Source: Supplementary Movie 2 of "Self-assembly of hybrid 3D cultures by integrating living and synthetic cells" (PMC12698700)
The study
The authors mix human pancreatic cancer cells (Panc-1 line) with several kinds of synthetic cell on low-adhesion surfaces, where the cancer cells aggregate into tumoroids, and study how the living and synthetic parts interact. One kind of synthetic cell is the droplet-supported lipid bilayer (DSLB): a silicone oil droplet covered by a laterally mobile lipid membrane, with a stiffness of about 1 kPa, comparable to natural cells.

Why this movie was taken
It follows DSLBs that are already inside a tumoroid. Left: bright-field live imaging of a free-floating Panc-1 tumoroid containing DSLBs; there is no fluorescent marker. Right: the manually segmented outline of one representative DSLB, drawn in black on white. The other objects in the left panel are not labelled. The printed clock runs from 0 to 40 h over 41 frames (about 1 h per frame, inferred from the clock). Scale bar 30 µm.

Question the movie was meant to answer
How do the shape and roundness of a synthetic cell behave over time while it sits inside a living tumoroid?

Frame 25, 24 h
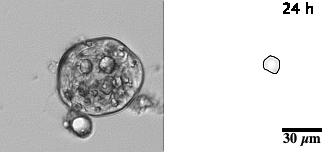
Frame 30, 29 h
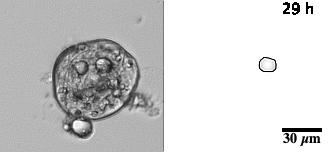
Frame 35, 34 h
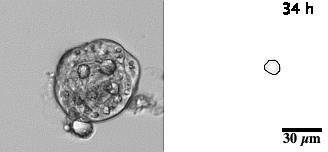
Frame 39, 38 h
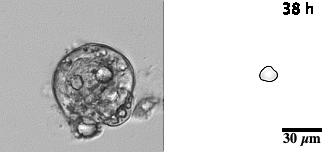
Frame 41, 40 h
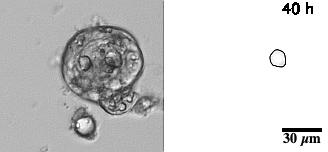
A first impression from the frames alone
A lobe packed with small round bodies emerges from the granular pole and stands on a neck: possible bulk expulsion of debris. By 38 h a creased lobe lined with small round bodies appears, and by 40 h it protrudes on a narrow neck. It arises on the side where granular bodies had collected. In other systems aggregates can shed dying cells from their surface (established). Here the lobe may be a coordinated ejection, a budding daughter aggregate, or tissue left behind on the loose body when the main mass moved away. The earlier 5-9 h lobe was resorbed without an evident neck, so the two lobes may have different causes.

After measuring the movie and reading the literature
Late bump on tumoroid: expulsion not shown
In the last three hourly frames of one movie, a bump of about one or two cells holding a few round bodies shows at the edge of a tumoroid, but it appears together with a jump of the tumoroid and the loose bodies touching it, has no narrow neck and is never seen to leave, so expulsion of debris is not shown.

What cannot be tested comes first. This is one lobe on one tumoroid in the last 3 of 41 frames. There is no z-stack, death marker or membrane label, the movie stops before any outcome, and the only other movie shows an earlier stage.

The lobe itself is real. It is absent from the outline at 37 h, present at 38 h (frame 39) and further out at 40 h, with the same ringed bodies inside. It is about 26 µm wide, one or two cells by inference, and stands about 7, then 10 µm, beyond the main mass.

Three parts of the description fail or weaken. There is no narrow neck: in the last frame the lobe is 37 px wide at its junction and narrows outward. It does not clearly arise from the granular sector, and small round bodies line most of the rim. Nothing is expelled: 0 detachments.

The onset is confounded. In the step where the lobe appears, the loose bright body changes more than in any of the other 39 transitions, the tumoroid core has its second-worst match of 40, and the debris at the right shifts by 8 px. This fits a tilt or jolt that brought an edge cell into profile. The segmented droplet also moves about 8 px down relative to the tumoroid centre, and cell outlines with round bodies were already visible inside the right flank before.

Several results count against this reading. Matching the earlier right-hand bulge to the lobe failed. Core mismatches as large occur at 9-10 h without such a lobe, the apparent tilt is modest, and the background offers no test of stage or focus. The bodies that moved touch the tumoroid, so a growing lobe might have pushed them. I therefore put the tilt at about 45% and real outgrowth of a cell or small bud at about 30%; expulsion of debris is about 8%.

From 39 to 40 h the main mass jumps about 14 µm and leaves the bright body while the lobe stays beside the debris. Passive pulling could deepen the notches; it is not tested.

The paper uses this movie for droplet deformation and plots 17 h; figures 1, 2, S2, S3 and S4 do not show this event. Detachment of single cells and clusters on stalks from free-floating cancer organoids has been filmed and scored with a caspase reporter (PMC6137025). 'Already known' refers to that kind of event, should the bud be real; at most, one unfinished example in another cell line is left.

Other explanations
1. Real outgrowth of one rounding, vacuolated or dying cell, or a small cluster beginning to bud: about 30%. For: same bodies inside while protrusion rises in 39-41; the lobe lies between the debris and the bright body, and could have displaced them. Against: onset in one step, no stalk, no detachment, movie ends.
2. Tissue held by loose debris while the main mass moved off, as main cause: about 12%. For: 40->41 geometry. Against: lobe already present in 39. As a contributor to the shape in 41 it is likely.
3. Bulk expulsion of debris: about 8%. For: bodies in the lobe. Against: 0 releases, broad base, smooth outline, similar bodies elsewhere on the rim; no death marker, so death is untested.
4. Focus change or splice as sole cause: about 5%. For: debris sharpness doubles. Against: bright-body sharpness hardly changes at that step (505.9 to 505.6) and the lobe persists with the same contents.

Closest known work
Nearest: PMC6137025 (opened, passages). Free-floating ovarian cancer organoids on polyHEMA, imaged every 10 min: 85 detachment events from OV90, 49% by groups of two or more cells, with stalks; caspase 3/7 imaging showed most detaching single cells die and most clusters survive. Same: free-floating carcinoma aggregate, cell-scale protrusion. Different: stalks and detachment were seen there; here neither, in a Panc-1/droplet hybrid. Left as new: at most one unfinished protrusion in another cell line.
PMC13248798 (opened, passages): cell-microgel hybrid aggregates rotate as they assemble. Makes rolling plausible, but it is another system and does not show that this tumoroid rolled.

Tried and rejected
Polar correlation for in-plane rotation: at 38->39 peak match falls to 0.22-0.30 and the angles disagree; the 40-transition search returns a 30 deg core rotation at a match of only 0.27, not trusted. Bulge matching: failed. Opening-based lobe segmentation merged loose bodies. Blob counting was dominated by texture, so no body count is claimed. Background as a stage or focus test: uninformative. My first draft said a local event could not move the neighbours; withdrawn, because they touch the tumoroid. The 5-9 h lobe is not distinct by frame 10, at a step where core match is also lowest (9->10, 0.25); resorption and turning out of view cannot be separated.

